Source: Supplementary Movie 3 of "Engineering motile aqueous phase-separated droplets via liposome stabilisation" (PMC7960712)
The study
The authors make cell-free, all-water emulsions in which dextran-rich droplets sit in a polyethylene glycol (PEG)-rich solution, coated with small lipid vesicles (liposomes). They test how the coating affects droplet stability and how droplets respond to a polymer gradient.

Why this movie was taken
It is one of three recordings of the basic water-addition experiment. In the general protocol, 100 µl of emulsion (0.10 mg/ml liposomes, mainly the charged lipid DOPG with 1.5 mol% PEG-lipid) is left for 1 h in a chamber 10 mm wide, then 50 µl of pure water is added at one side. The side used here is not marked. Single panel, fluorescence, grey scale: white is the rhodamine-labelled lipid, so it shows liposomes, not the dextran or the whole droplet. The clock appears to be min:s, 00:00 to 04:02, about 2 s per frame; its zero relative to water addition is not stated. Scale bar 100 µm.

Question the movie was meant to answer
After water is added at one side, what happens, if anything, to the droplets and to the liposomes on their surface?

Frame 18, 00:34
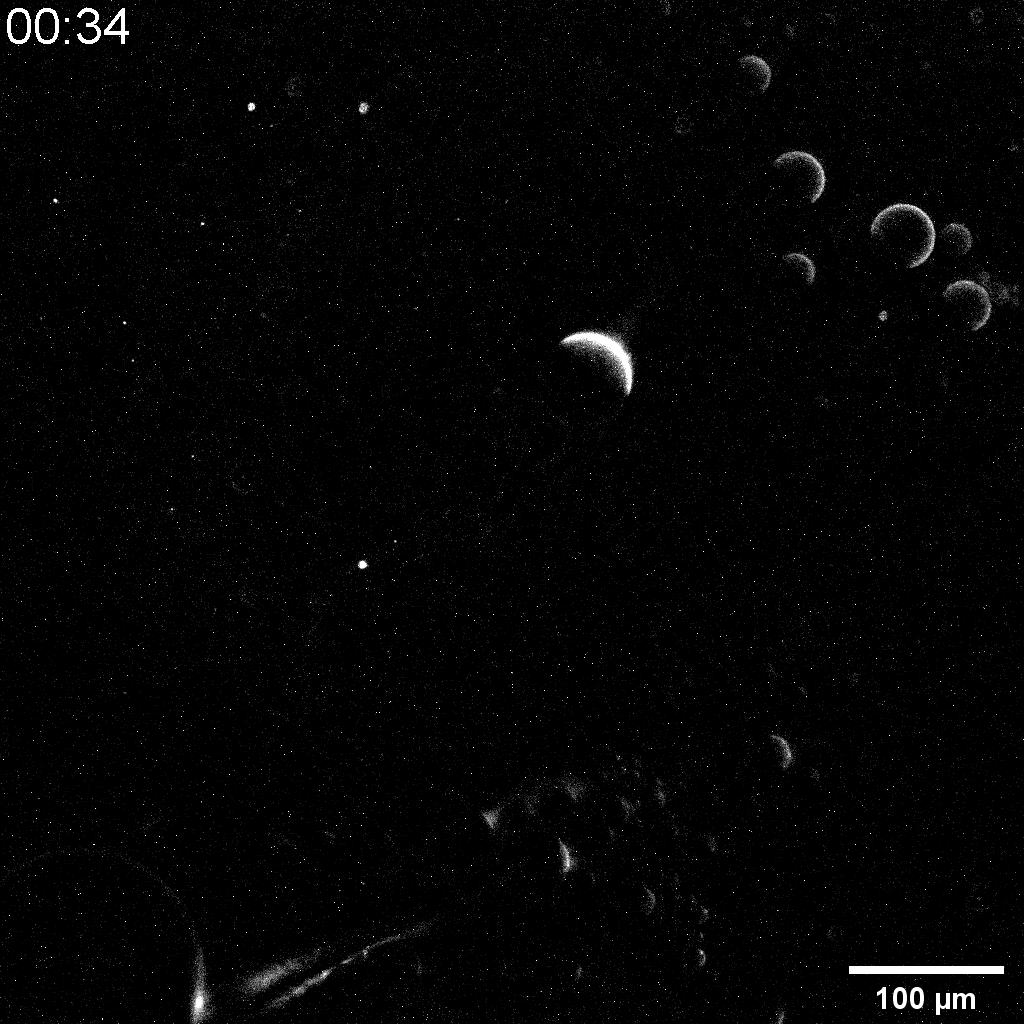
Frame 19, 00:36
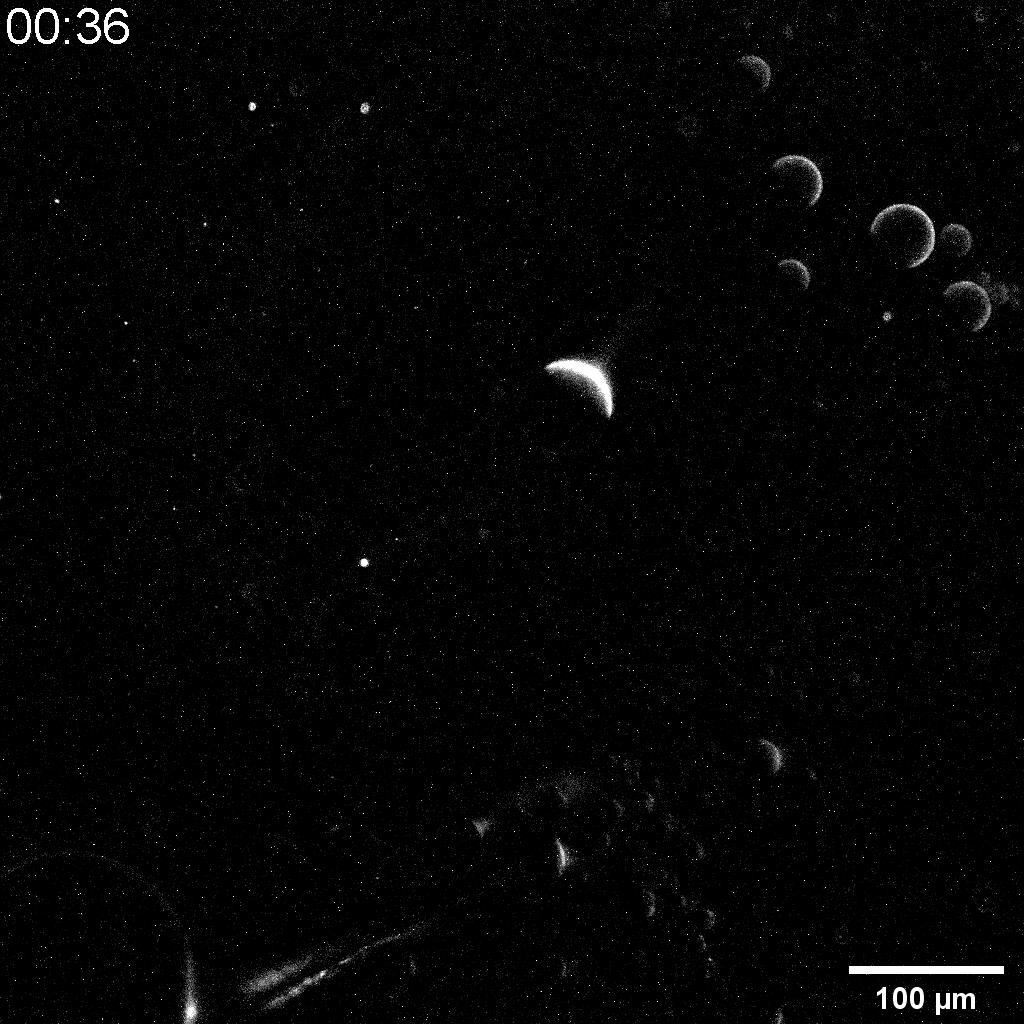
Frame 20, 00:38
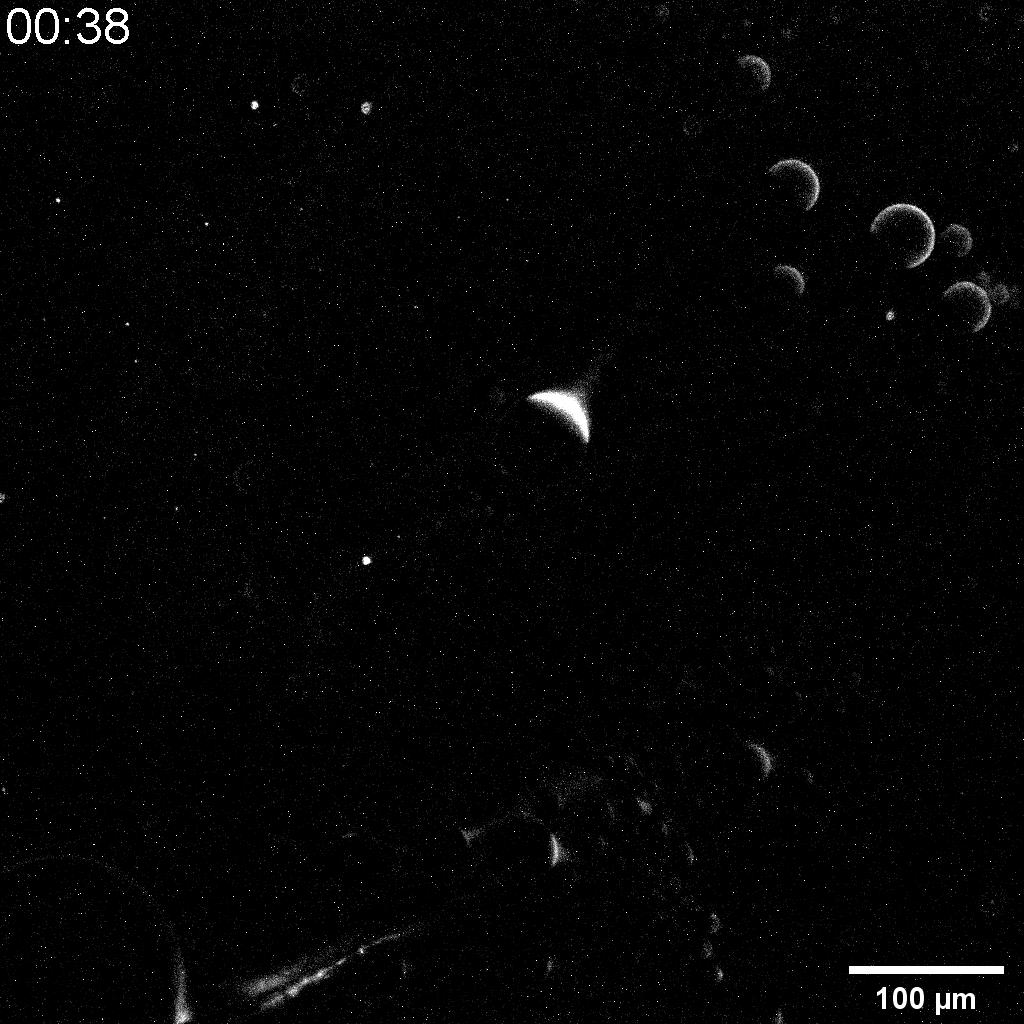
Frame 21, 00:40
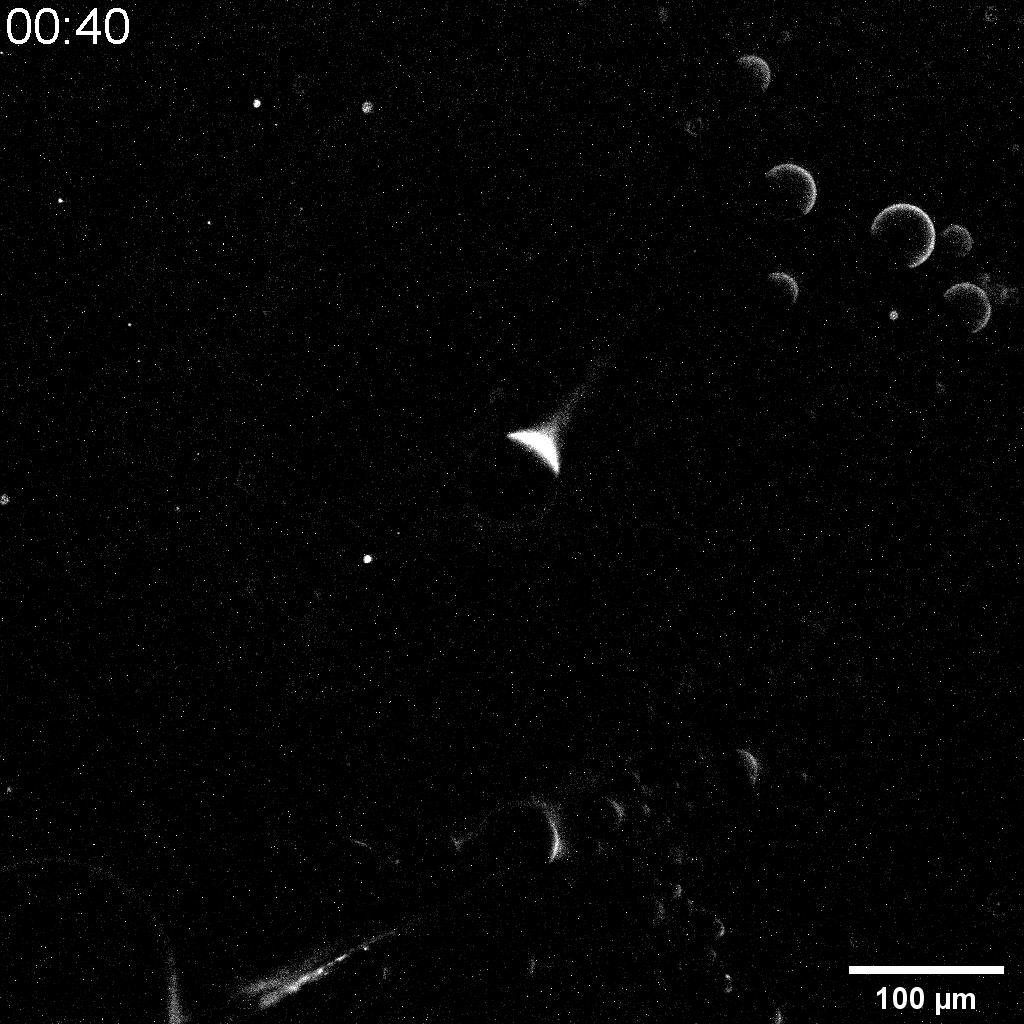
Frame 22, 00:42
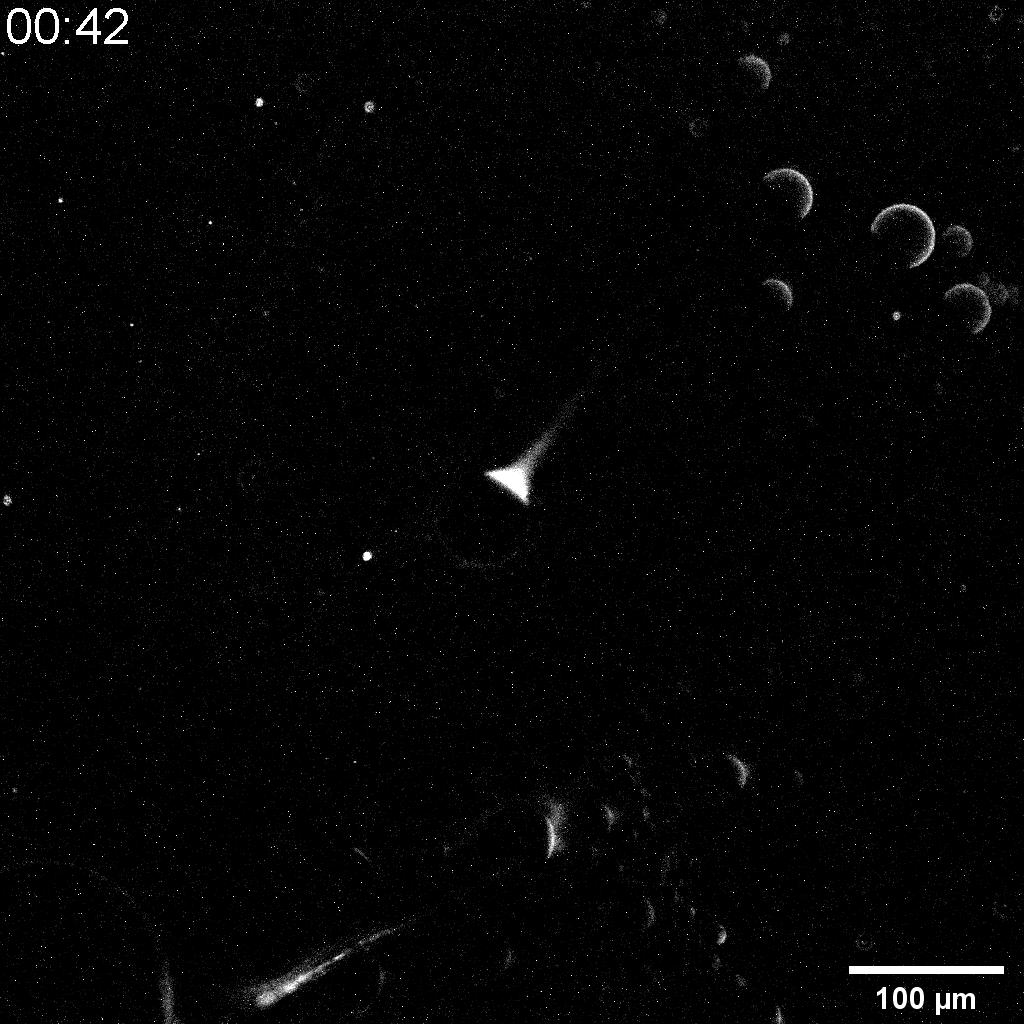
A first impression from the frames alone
The place where caps collapse into triangles seems to step back toward the waiting droplets, like a slow front. Seen: caps become triangles in turn at about 00:42, 01:28, 02:32, 03:04 and 03:12. The first two do so at nearly the same spot. Projected on the common travel direction, later collapses lie progressively farther back, by very roughly 80-90 µm over 2.5 min on the contact sheets. The largest droplet also starts late, after droplets ahead of it. Inference: a threshold in the polymer field, perhaps local gradient or interfacial tension, may retreat at about 0.5-0.6 µm/s. This refines the notes, which favoured a fixed location. The droplets differ in size and lateral path, and one follower started moving before the largest from a similar position, so a simple planar front is not proven.

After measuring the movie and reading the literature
No clear retreating line where droplet caps collapse
As dextran droplets swim towards added water their lipid caps shrink to triangles one after another, but tracking six droplets in this movie gives no reliable sign that the place of collapse steps back towards the waiting droplets.

Water added at one side makes these dextran droplets swim, their fluorescent liposomes swept to the rear. The first reader proposed that the place where caps collapse into triangles steps back towards the waiting droplets at 0.5-0.6 µm/s, like a front. The decisive test, imaging the polymers, cannot be run on this movie, and only six droplets can be tracked.

The order of events is there. At the reader's own times, five of five collapses give positions of 320, 323, 242, 222 and 229 µm between 42 and 192 s, a slope of -0.74 µm/s. But these times mark different stages: droplet B passes the shape criteria at 74-77 s, not 88 s, and at 8-10 µm/s this shifts it by about 100 µm.

With the same criteria applied to all droplets, none of eight gives a significant trend; the lowest permutation p is 0.23. Seven of the eight slopes are still negative, which I report against my reading. The three main ones fall to about zero without the first droplet, the largest and already far ahead at frame 1. Five of six droplets reach 1 µm/s at 31-58 µm, at times from 6 to 141 s, without the order a simple line would give.

Two steady quantities remain. Collapse comes 65-93 µm after each droplet's own onset in six of six, by two criteria, though a later criterion is looser at 126 ± 16 µm. Peak speed falls at 287 ± 12 µm in six of six. Without the first droplet a fixed place and a fixed run length fit about equally well, so I lean to run length only moderately. It agrees with the source paper, where speed and coating loss track the bare fraction of the surface, but run length and speed are linked, and the mechanism is inferred.

Backward-moving lines exist elsewhere for other events. In Movie 1, start of motion moves back at about 1.2 µm/s (55-57 droplets) and cap flattening at 0.56 µm/s (41). In Movie 2, start of motion does so at one of two thresholds. Water spreading inward would give this. The paper does not plot it and takes the gradient as constant. A solute front crossing waiting condensates is already published.

The droplet that overtakes the largest was formed by a merger at frames 59-60, so its start is partial.

In the upper-right group of this movie the stated front is not supported; a weak one is not excluded.

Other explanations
1. Fixed landscape in space. FOR: peak speed at 287 ± 12 µm in 6 of 6 over 160 s; radius to 0.5 at 180-209 µm in 5 of 5 measurable; fits as well as run length once A is left out. AGAINST: A collapses 50-90 µm further on; peak speed may also mark loss of focus or of cap. About 20%.
2. Polymer threshold retreating at 0.5-0.6 µm/s (first reader). FOR: by-eye slope -0.74; 7 of 8 objective slopes negative; a real onset line moves back in Movie 1. AGAINST: lowest p = 0.23; the main trends vanish without A; 1 µm/s is reached at similar places (31-58 µm) at 6, 23, 95, 120 and 141 s in 5 of 6 droplets, with no order in time. About 12%.
3. Size sets collapse position. FOR: r = 0.76-0.95 with radius for early criteria. AGAINST: rests on A; D (19 µm) does not collapse further on than B or C at radius 0.6; r = 0.07 at radius 0.5. About 8%.
4. Background flow carrying the field back. FOR: many small specks drift 0.1-1.0 µm/s against travel, similar in size to the claimed front. AGAINST: A's shed tail moved only a few pixels sideways in frames 27-39, though drift along it is not constrained. About 5%.

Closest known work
Nearest: PMC7960712 (source, opened): same cap shrinkage, shedding and speed-ε link; does not plot position of collapse or a front. PMC11082165 (opened, passages): a sharp pH front crosses waiting PEG-BSA condensates, whose internal flow accelerates before they swim and dissolve; so a front through waiting droplets is known in kind; differs in having no liposome cap and an imposed solute. PMC11194826 (opened, passages): particles move to lower PEG; PEG diffusivity about 1e-10 to 1e-11 m²/s; solid particles. PMC9091213 (abstract only): chemotactic Janus oil droplets. Five searches showed no paper on a retreating collapse line. Left as new here: nothing established; only unplotted positions and run lengths in six droplets.

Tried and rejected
First tracking failed from wrong seeds, fixed in checks. First analysis of Movies 1 and 2 used wrong scale bars, discarded for a check (0.323, 0.366 µm/px). Rejected: stage drift (stuck specks 0.00 µm/s). Not rejected outright: a fixed place for collapse, see rivals. Distance from first tracked position looked tighter still (90 ± 5 µm, radius to 0.8) but the first positions of C and E were my choice of start frame, so it is not used. Lower-group tracks swap or break, not used, so the result covers the upper-right group only. Closed-ring count in Movie 1 falls from 15-17 to 0 by 165 s, too sparse for a speed.

